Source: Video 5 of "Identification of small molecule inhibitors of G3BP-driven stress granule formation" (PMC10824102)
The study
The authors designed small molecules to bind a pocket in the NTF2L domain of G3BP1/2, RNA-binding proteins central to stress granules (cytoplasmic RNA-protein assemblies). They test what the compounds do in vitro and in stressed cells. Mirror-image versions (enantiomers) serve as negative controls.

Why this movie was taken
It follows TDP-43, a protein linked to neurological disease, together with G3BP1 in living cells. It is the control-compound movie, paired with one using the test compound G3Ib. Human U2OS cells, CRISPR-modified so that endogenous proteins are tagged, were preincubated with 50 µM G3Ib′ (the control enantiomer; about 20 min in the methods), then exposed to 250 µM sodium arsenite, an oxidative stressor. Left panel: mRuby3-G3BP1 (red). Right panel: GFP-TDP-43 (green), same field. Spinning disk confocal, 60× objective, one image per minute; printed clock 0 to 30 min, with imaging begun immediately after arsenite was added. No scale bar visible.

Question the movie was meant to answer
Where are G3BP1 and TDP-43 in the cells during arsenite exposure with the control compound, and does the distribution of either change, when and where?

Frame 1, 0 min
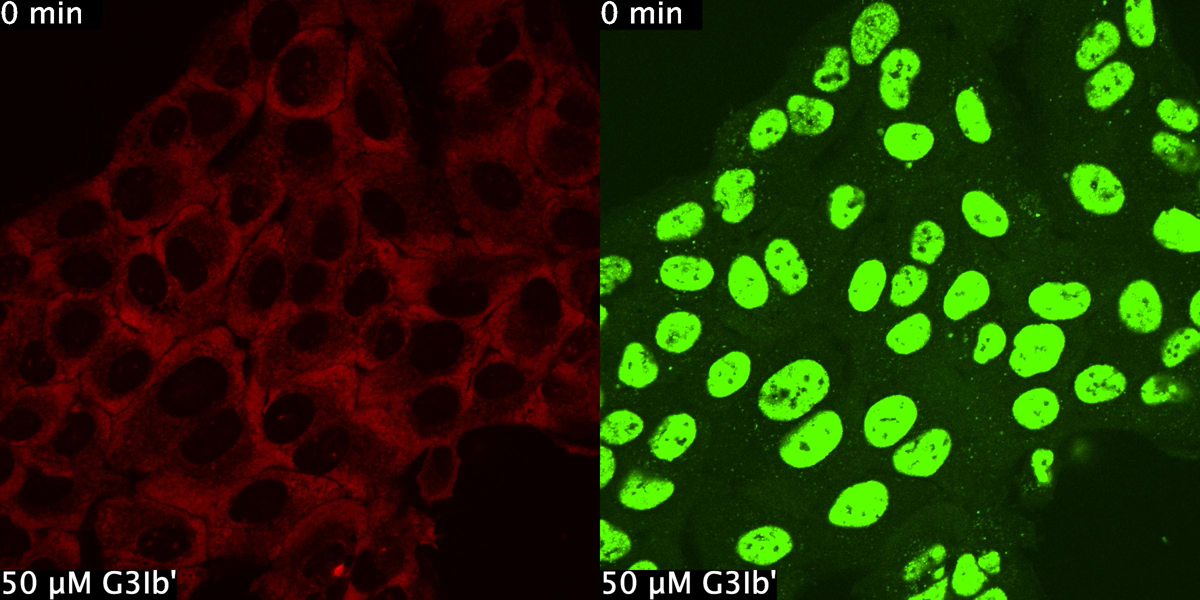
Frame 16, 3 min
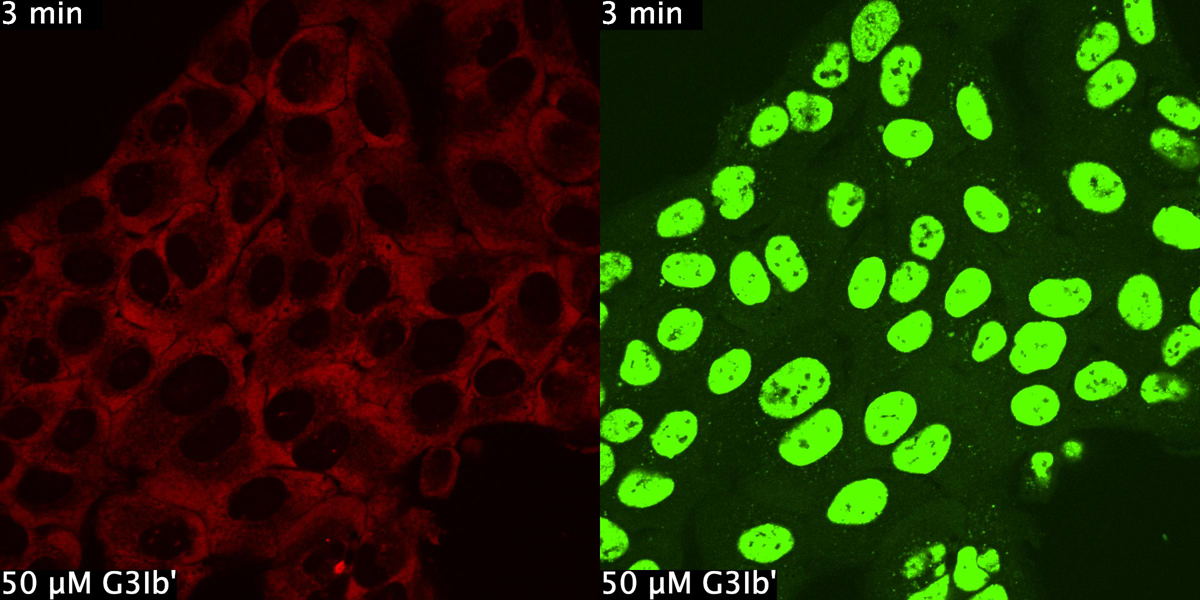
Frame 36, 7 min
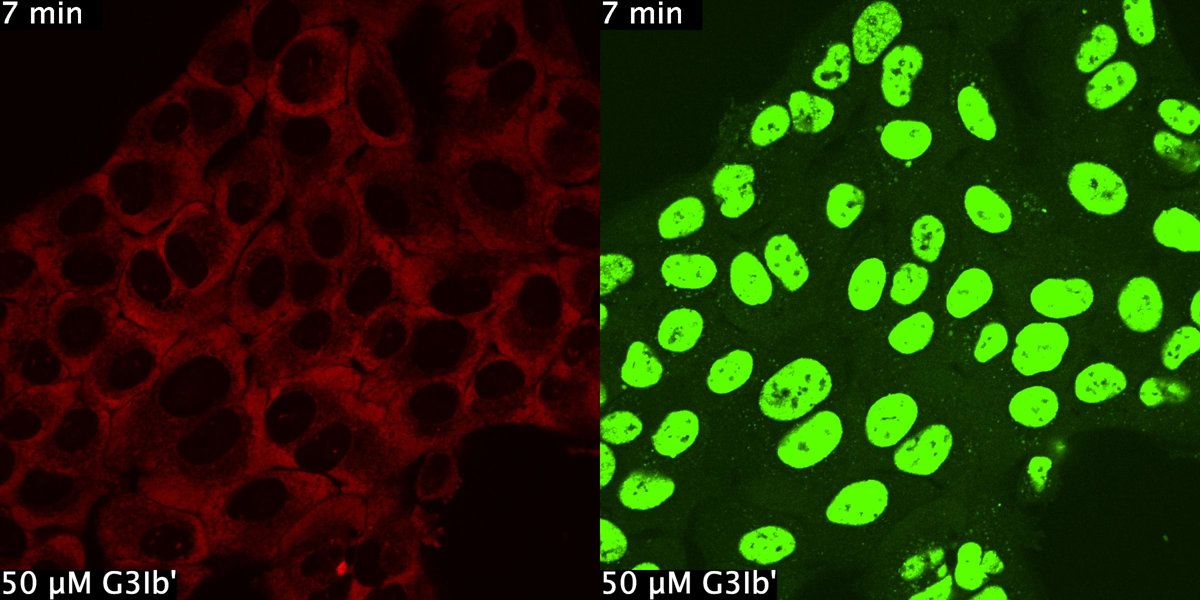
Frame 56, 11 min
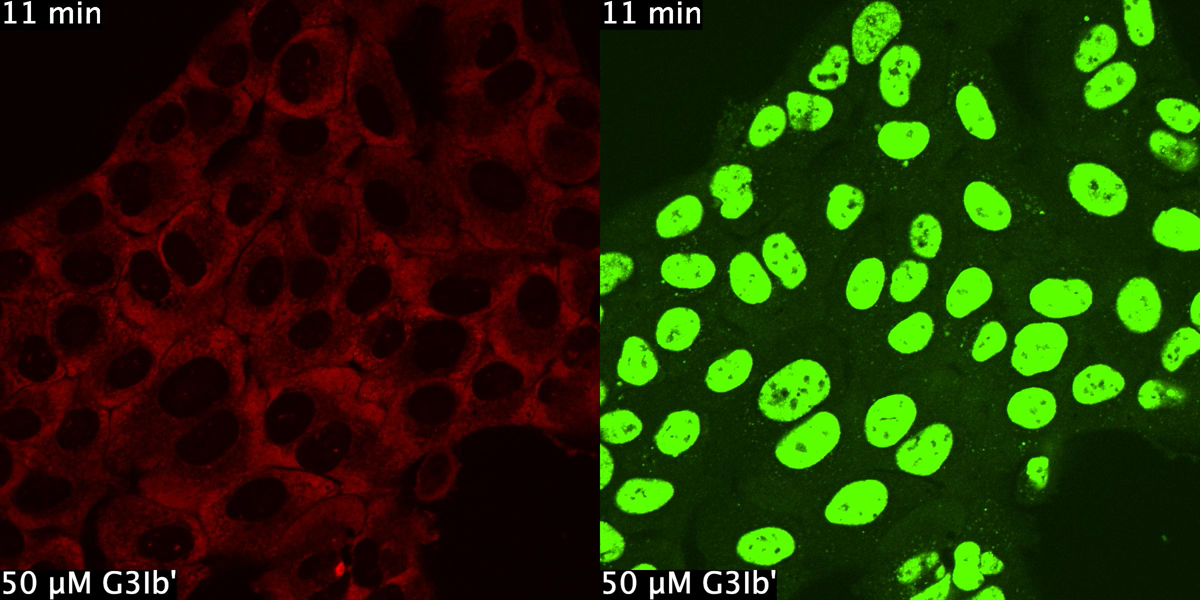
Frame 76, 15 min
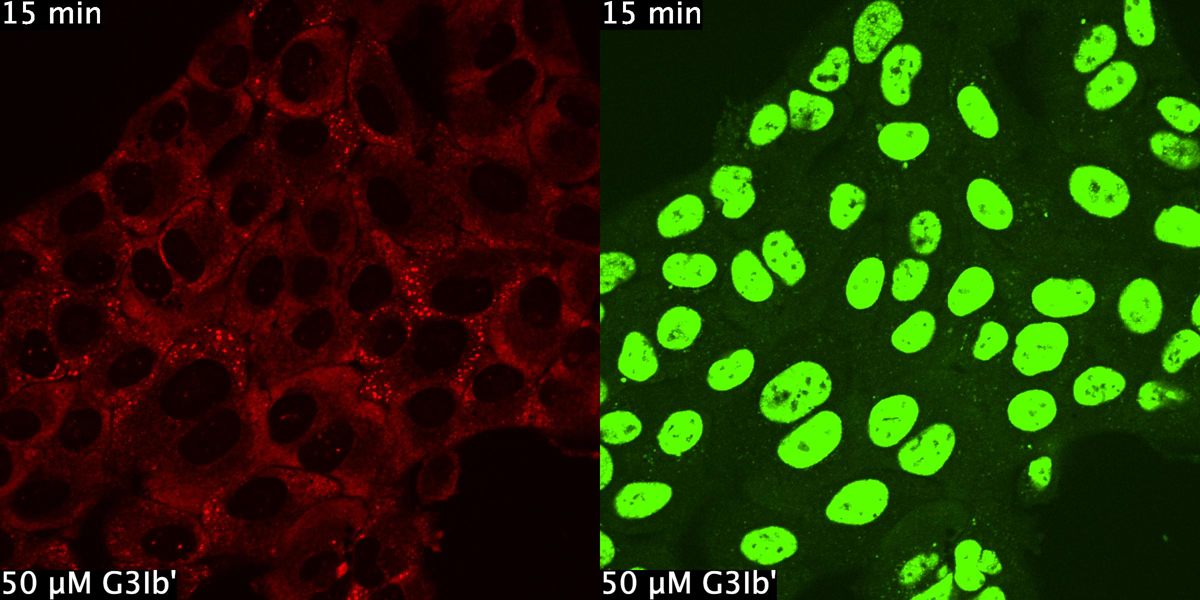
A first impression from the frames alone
G3BP1 foci multiply inside nuclei during arsenite, apparently independently of cytoplasmic granule assembly. Seen: small dim G3BP1 foci lie within the TDP-43-defined nuclei in about a quarter of cells at the start. My notes record a rise to well over half of nuclei, about fourfold in foci, beginning by about 11 min, before clear cytoplasmic onset at 12 min. The notes also record a similar rise in the paired G3Ib movie, where cytoplasmic granules are largely absent. Established: G3BP1 is mainly cytoplasmic. Inference: these could be nuclear RNA-protein bodies that do not need the NTF2L pocket, or cytoplasm trapped in envelope folds as nuclei change shape. Either would be a stress response separate from stress granules. Granules above or below the nucleus could explain some late foci, but not easily the early ones or those in the G3Ib movie.

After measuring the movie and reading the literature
Stress-granule protein brightens in pockets within nuclei
During arsenite stress the granule protein G3BP1 forms more and brighter small spots inside the nuclear outline (about four times as many in the control-compound movie, about half as many again with a granule inhibitor); the spots sit in holes in the nuclear protein TDP-43 and look most like cytoplasm-filled folds of the nuclear envelope, but no membrane marker was imaged to prove it.

No envelope marker, z-stack or unstressed time course exists in these movies, so where the spots lie relative to the membrane, and why they grow, are untested. What follows is what is seen, then the inference.

G3BP1 normally gathers into cytoplasmic stress granules under arsenite. In the control-compound movie, spots within the TDP-43-defined nuclear outline also rise, from 26-34 to 105-111, and positive nuclei from about 21 to about 40 of 50; dark noise spots stay at 0-11. They were not shown to come first: onset is 10 versus 12 minutes and scaled curves nearly overlap.

With G3Ib the change is smaller. Spots per nucleus rise about 1.5-fold (50 in 26 to 84 in 30), the share of positive nuclei hardly moves, and the main change is brightness, with summed contrast up 2.7-fold from about 13 minutes. Cytoplasmic signal rises 1.7-fold, later, from 21 minutes. This is partial evidence of independence, from one field. Other movies do not strengthen it: in V2 at 50 µM cytoplasmic spots rose more than nuclear ones, and in V7 both fell by similar fractions when inhibitor was added. Heat was undecided.

TDP-43 gives the best clue to location. After correcting a 3-pixel panel offset, spots lie in TDP-43 holes in both movies: 53-77 grey levels deep in the control and 41-45 with G3Ib, against 8-15 at random points. About a fifth to a quarter show no clear hole, and holes do not deepen as G3BP1 brightens. At the start, spots have about 0.8 of the nearby cytoplasm's brightness, as expected of thin channels of cytoplasm. Several are slits or streaks that keep their place (by eye).

By 30 minutes 62% of 104 control spots exceed nearby cytoplasm by a fifth, but only 35% of 84 with G3Ib, where the median is 0.90. So G3BP1 enrichment under the inhibitor is shown for a minority only.

The paper passages read do not discuss this, but Figure S2 shows it. Antibody-stained untagged cells have similar spots, which argues against a tag artefact. In G3Ia and G3Ib cells, eIF3η and PABPC1 also mark dots and streaks within nuclei, favouring cytoplasmic content; I did not count these.

My reading is envelope invaginations or grooves in which G3BP1 accumulates (about 65%). A nucleoplasmic body excluding TDP-43 is the main rival (about 18%), since some spots ring nucleoli; granules above or below the nucleus probably add to the control's late rise. Seven title-and-abstract searches found no such report. A lamin-marked z-stack with eIF3 and poly(A) staining, with and without arsenite and G3Ib, would decide it.

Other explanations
1. True nucleoplasmic G3BP1 bodies that exclude TDP-43 (about 18%). For: TDP-43 exclusion, fixed positions, perinucleolar rings. Against: cytoplasm-like starting level; eIF3η and PABPC1 in similar spots.
2. Ordinary granules above or below the nucleus, or optical spill (about 10% as main cause; probably part of the late control rise). For: the rise is far larger in the control (fourfold) than in V6 (1.5-fold per nucleus); close timing in main; in V7 nuclear and cytoplasmic densities fall by similar fractions. Against: foci present at 0 min; TDP-43 dips; V6 nuclear signal rises before the cytoplasmic.
3. More envelope folding without G3BP1 enrichment (about 6%). For: most V6 foci stay near cytoplasm level. Against: dips do not deepen; 62% of late main foci exceed cytoplasm by a fifth.
4. Tag or imaging artefact (about 1%). Against: seen with mRuby3, with GFP and with G3BP1 antibody (Fig. S2H); GFP is lower, not higher, at foci, so not bleed-through.

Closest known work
Nearest paper opened: PMC10824102, the source. Same cells; its Fig. S2 shows the dots but the passages read do not discuss them. Left as new: the count over time, the TDP-43 holes, and the link to eIF3η/PABPC1 streaks.
PMC11635782 (opened, passages): 'intranuclear' refers to G3BP1 mRNA, not protein foci; not a match.
Abstract or opening only, not opened: PMC9243388 (review of nucleoplasmic reticulum, the proposed compartment; no G3BP1 in the abstract); PMC6351838 (fly tau, invaginations and mRNA accumulation); PMC11998503 (viral protein takes G3BPs into the nucleus; different mechanism); PMC6657421 (nuclear clefts and intranuclear TDP-43/FUS inclusions; different disease tissue).
Seven searches of titles and abstracts found no report of arsenite-increased G3BP1 foci in nuclear invaginations. A report inside a paper's text or figures would be missed.

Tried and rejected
My earlier statement that nuclear foci selectively survive G3Ia/G3Ib addition (V7) is withdrawn: density per 1000 px fell 15.1 to 8.8 in nuclei and 26.1 to 13.5 in cytoplasm (G3Ia), and 8.5-11.9 to 5.6 against 22-24 to 10.2 (G3Ib), similar fractions, on 1-5 nuclei before. Foci do remain (12 of 14 and 11 of 11 nuclei positive at the 32-min label), but so do some cytoplasmic ones.
V2 at 50 µM: nuclear 1.2 to 2.4, cytoplasm 1.7 to 6.4, so cytoplasm rose more; this speaks against nuclear preference there.
V8 heat: 2-6 nuclei per panel, panels disagree.
First detector: its cytoplasmic count missed obvious granules and its dark control caught nuclear edges; replaced. TDP-43 test before registration: no dip in main, displaced dip in V6; repeated with the measured 3 px offset. Tracking controls drifted onto real foci, so predecessor fractions were dropped (0.64 foci v 0.64 random). A check stopped on an edge error; redone in a check.

